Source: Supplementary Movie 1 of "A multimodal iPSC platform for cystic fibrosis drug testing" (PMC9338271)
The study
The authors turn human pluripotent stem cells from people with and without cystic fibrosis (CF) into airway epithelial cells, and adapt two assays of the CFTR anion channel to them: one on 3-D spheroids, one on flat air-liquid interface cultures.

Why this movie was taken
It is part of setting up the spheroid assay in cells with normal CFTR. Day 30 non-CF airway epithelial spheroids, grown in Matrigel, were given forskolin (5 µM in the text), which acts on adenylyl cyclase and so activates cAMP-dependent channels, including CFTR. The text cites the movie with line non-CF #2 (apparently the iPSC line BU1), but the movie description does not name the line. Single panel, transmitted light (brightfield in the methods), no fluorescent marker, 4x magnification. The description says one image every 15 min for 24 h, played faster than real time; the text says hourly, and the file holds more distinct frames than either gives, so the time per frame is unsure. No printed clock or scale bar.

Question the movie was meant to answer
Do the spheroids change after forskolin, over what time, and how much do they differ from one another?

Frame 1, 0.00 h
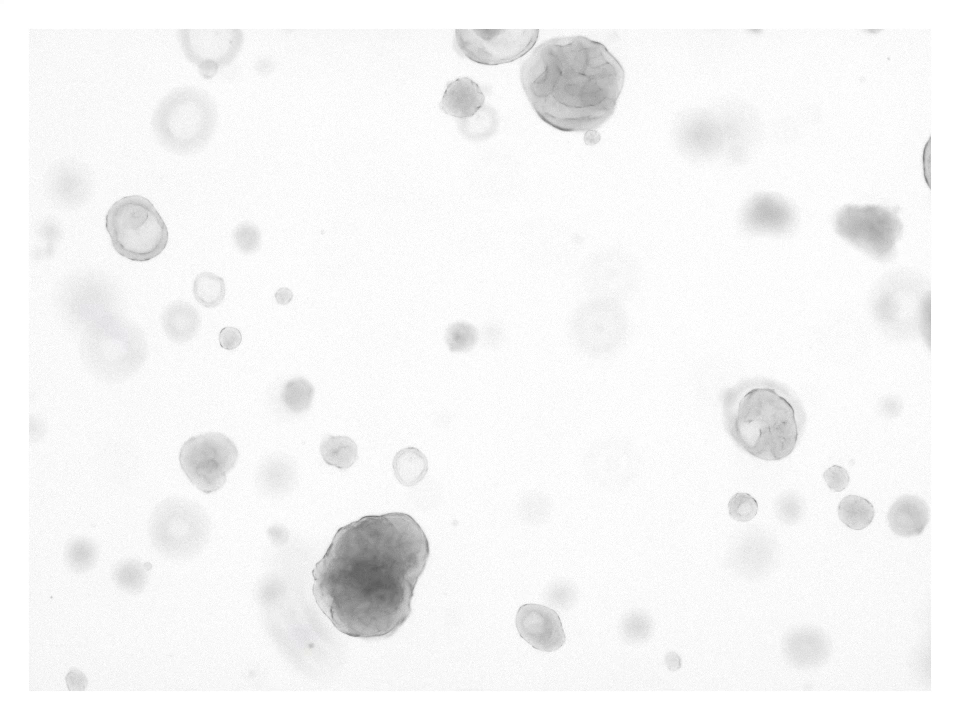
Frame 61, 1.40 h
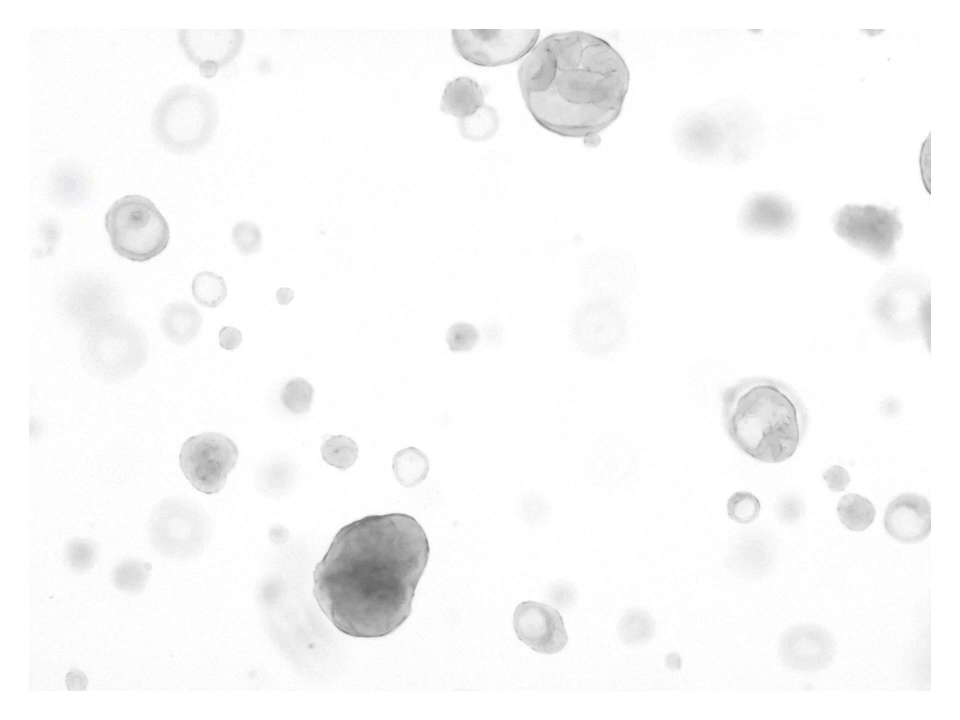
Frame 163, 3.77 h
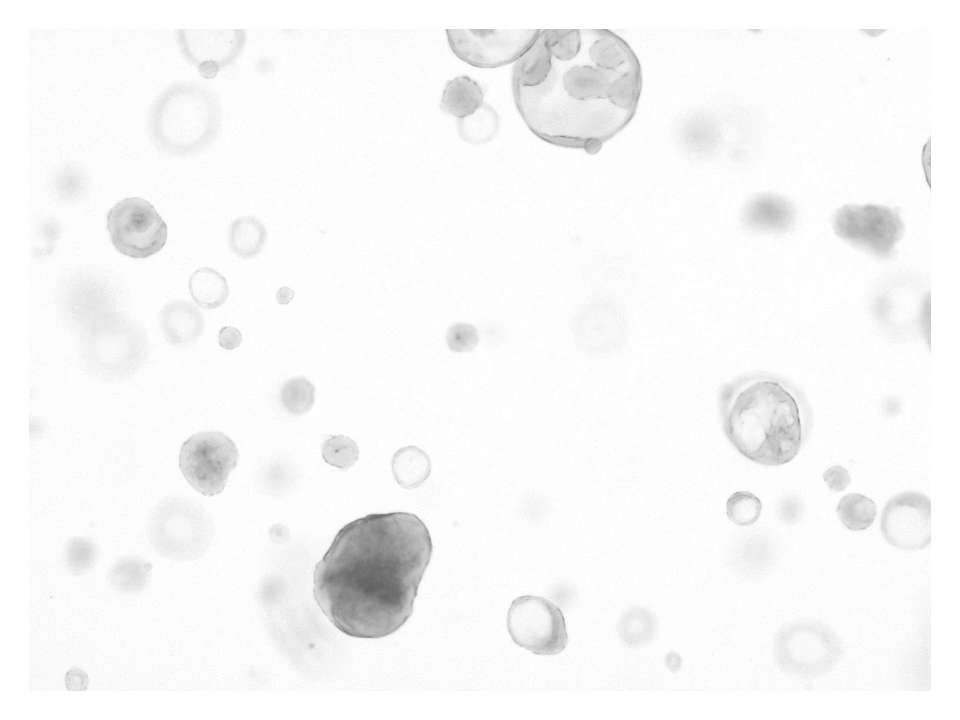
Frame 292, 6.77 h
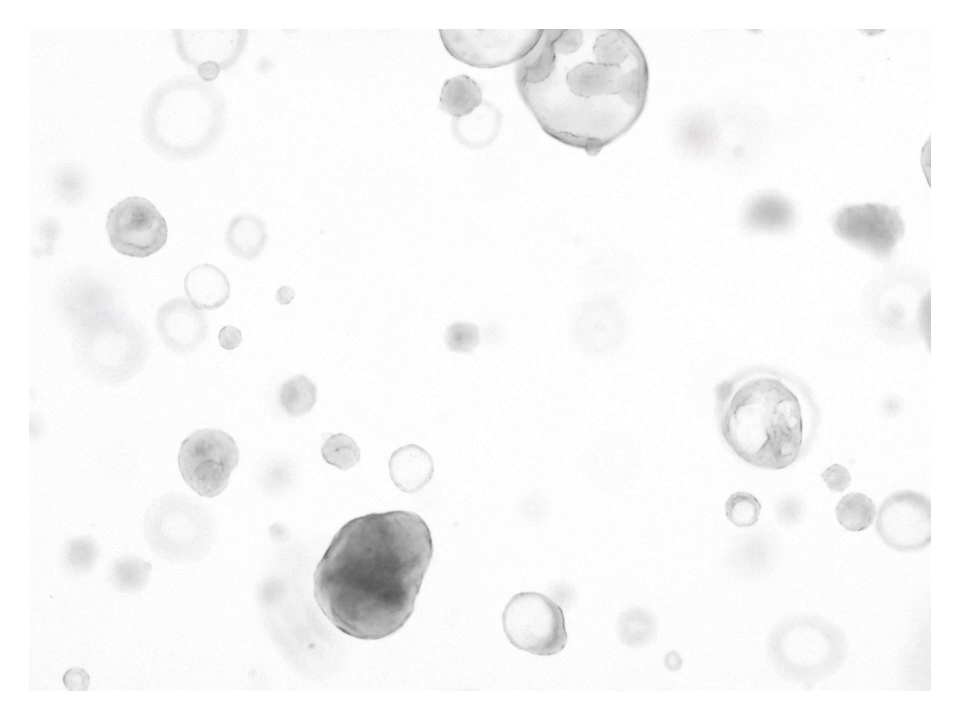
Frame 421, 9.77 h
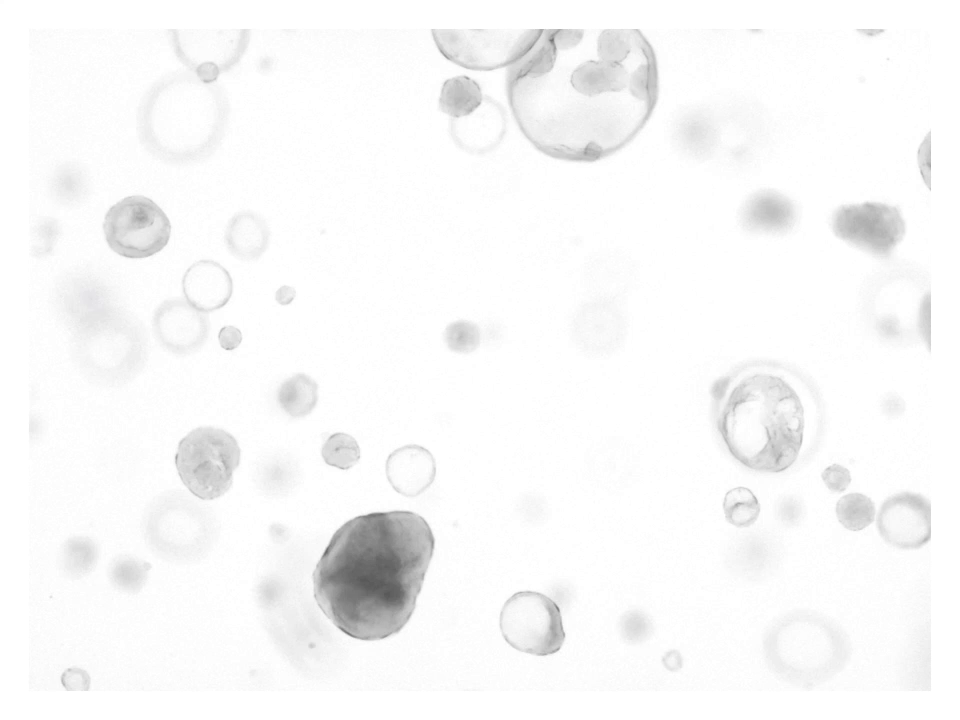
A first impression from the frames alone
Folded spheroid sits inside a second, faster-growing outline: possible cyst-in-cyst. Seen: a faint outer ring lies close outside the sharp folded rim at the start. By the end it is much larger, and the gap on the upper side has widened clearly, so the outer outline advances roughly twice as far as the inner one there. A small blurred body on the left flank moves outward with the outer ring. The earlier notes described only the inner folded body. Inference: this may be a thin-walled cyst with folded epithelium inside it, and fluid collecting in both the inner compartments and the space between. Fluid between two walls would need apical surface facing that space, which would imply unusual or mixed polarity. Plainer readings are one large spheroid whose equator is out of focus while its folded cap is in focus, or a second spheroid stacked above or below. If it is one object, size measured on the sharp rim underestimates its swelling.

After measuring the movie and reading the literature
Swelling spheroid with a second, blurred outline
One folded airway spheroid really does lie within a fainter ring that grows faster than it does, but a single-plane movie cannot show whether it is inside the ring's cyst, and the ring's steady blur makes two bodies or lobes at different depths somewhat likelier.

What cannot be decided comes first: this is one object (n = 1) in one focal plane, without a scale, a z-stack or a stain. Number of walls, polarity and where fluid goes are untested.

What is seen is solid. The folded spheroid on the right lies within a fainter outline that expands more. The outer outline was fitted in 43 of 43 time points, its radius going from 40.9 to 83.3 px, a fourfold area gain. The sharp folded outline gains about 3.4-3.5-fold by its widths. On the upper side the outer edge advances 46 px and the inner 24 px, so 'roughly twice' holds there. A small blurred body travels outward with the ring. Late, the ring appears complete, and the folded body has its own thin right rim.

Depth is the open question. The ring's blur is nearly constant, 5-6 px, between that of an in-focus cyst (2-3 px) and isolated out-of-focus cysts (mostly 8-11.5 px). With an assumed ordinary 4x lens this puts the ring's equator at least about 38 px from the plane where the inner rim is sharp, whereas a sphere within a sphere allows about 4-7 px at the start. That disfavours simple nesting, but the calibration is inferred and a non-spherical cyst escapes it. A second argument failed: the sharp lower rim seemed to project beyond the ring's circle early, but late the visible ring bulges beyond such a circle by a similar amount at the same place.

The alternatives also have measurements against them. Chance stacking this well centred is rare (0.6-2% of random layouts, post hoc), and separate spheres would need a large depth gap. Joined lobes explain the centring but should blur more as they separate. A single cyst with its folded pole in focus has one precedent, the top cyst, but a spherical cut fails: the difference of squared radii rises about eightfold.

I rank two bodies or lobes at different depths (50%), one folded-pole cyst (27%), true nesting (20%), artefact (3%).

The paper reports the swelling and sparse plating against overlap. Figs 2C and 3 show round bodies within cyst outlines, unremarked and too coarse to resolve. Focal-plane blur is a known problem of bright-field organoid imaging. The modest lesson, from this object alone, is that the traced outline changes the area gain from about 3.4 to 4.1; both exceed the paper's stated individual maximum of 250%.

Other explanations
1. One cyst with a folded or septate pole in focus and its equator as the blurred ring, about 27%. For: the top cyst is folded tissue with a faint margin at first and opens into one wall (1 precedent); centring needs no coincidence; the flank body rides the wall. Against: for a sphere cut at a fixed plane R squared minus r squared is constant, but it rises from about 270 to about 2200 px squared; the late inner body has its own sharp right rim. A folded patch fixed at the pole escapes the first objection.
2. True cyst in cyst, about 20%. For: late, the inner outline lies inside a complete ring; near-centred; figures of the paper show bodies within cyst outlines. Against: blur too large and constant for nested spheres, but that rests on the assumed NA and on spherical shape; an outer cyst elongated in depth escapes it. Walls, polarity and secretion into the gap are untested.
3. Halo or focus drift, about 3%. Against: the ring carries a body, the gap grows, and the blur of B and of most isolated rings is roughly steady.

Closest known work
Nearest opened: PMC5871765 (OrganoSeg, passages). Organoids in gel lie in different focal planes, giving non-uniform blur in transmitted light even with low-NA objectives; overlapping spheroids need splitting. Same optical ambiguity. Left over: one measured pair whose outlines swell by different amounts.
PMC9338271 (source, opened): same swelling; bodies within outlines visible in figures, not discussed.
PMC12238380 (opened, passages): several lumens fuse to one as pressure rises in MDCK and pancreatic spheres. Same multi-lumen idea; other tissues, and here a septum is still visible at the end.
PMC10937908 (OrgaSegment, opened, passages): bright-field segmentation of CF intestinal organoids and lumen-to-whole area; nothing on nesting in those passages.
PMC6514079 (not opened; abstract opening): intestinal organoids collide and fuse in Matrigel, a route to joined lobes.
PMC9081652 (not opened; abstract opening): reversed-polarity intestinal organoids.
Three searches for nested, engulfed or double cysts showed no matching case in titles and openings; this is a limited search.

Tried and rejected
Ring trackers of checks sat inside the ring or on the inner rim; replaced in a check. First inner fit and body tracker failed and were redone. Generic fits to D and G failed on crowding and are unused; the same generic tracker was poor on the target (residual about 2 px), so target numbers come from checks.
Early crossing of the two outlines, used in my first draft against nesting, is withdrawn after the hold-out check.
A single tilted wall, sharp below and blurred above, is disfavoured: the late ring has similar blur below the folded body.
Not run: a z-stack and staining (impossible here), blur-to-depth calibration (no known depths in the file), and inner-outer growth correlation (all objects swell together, so it would not discriminate).

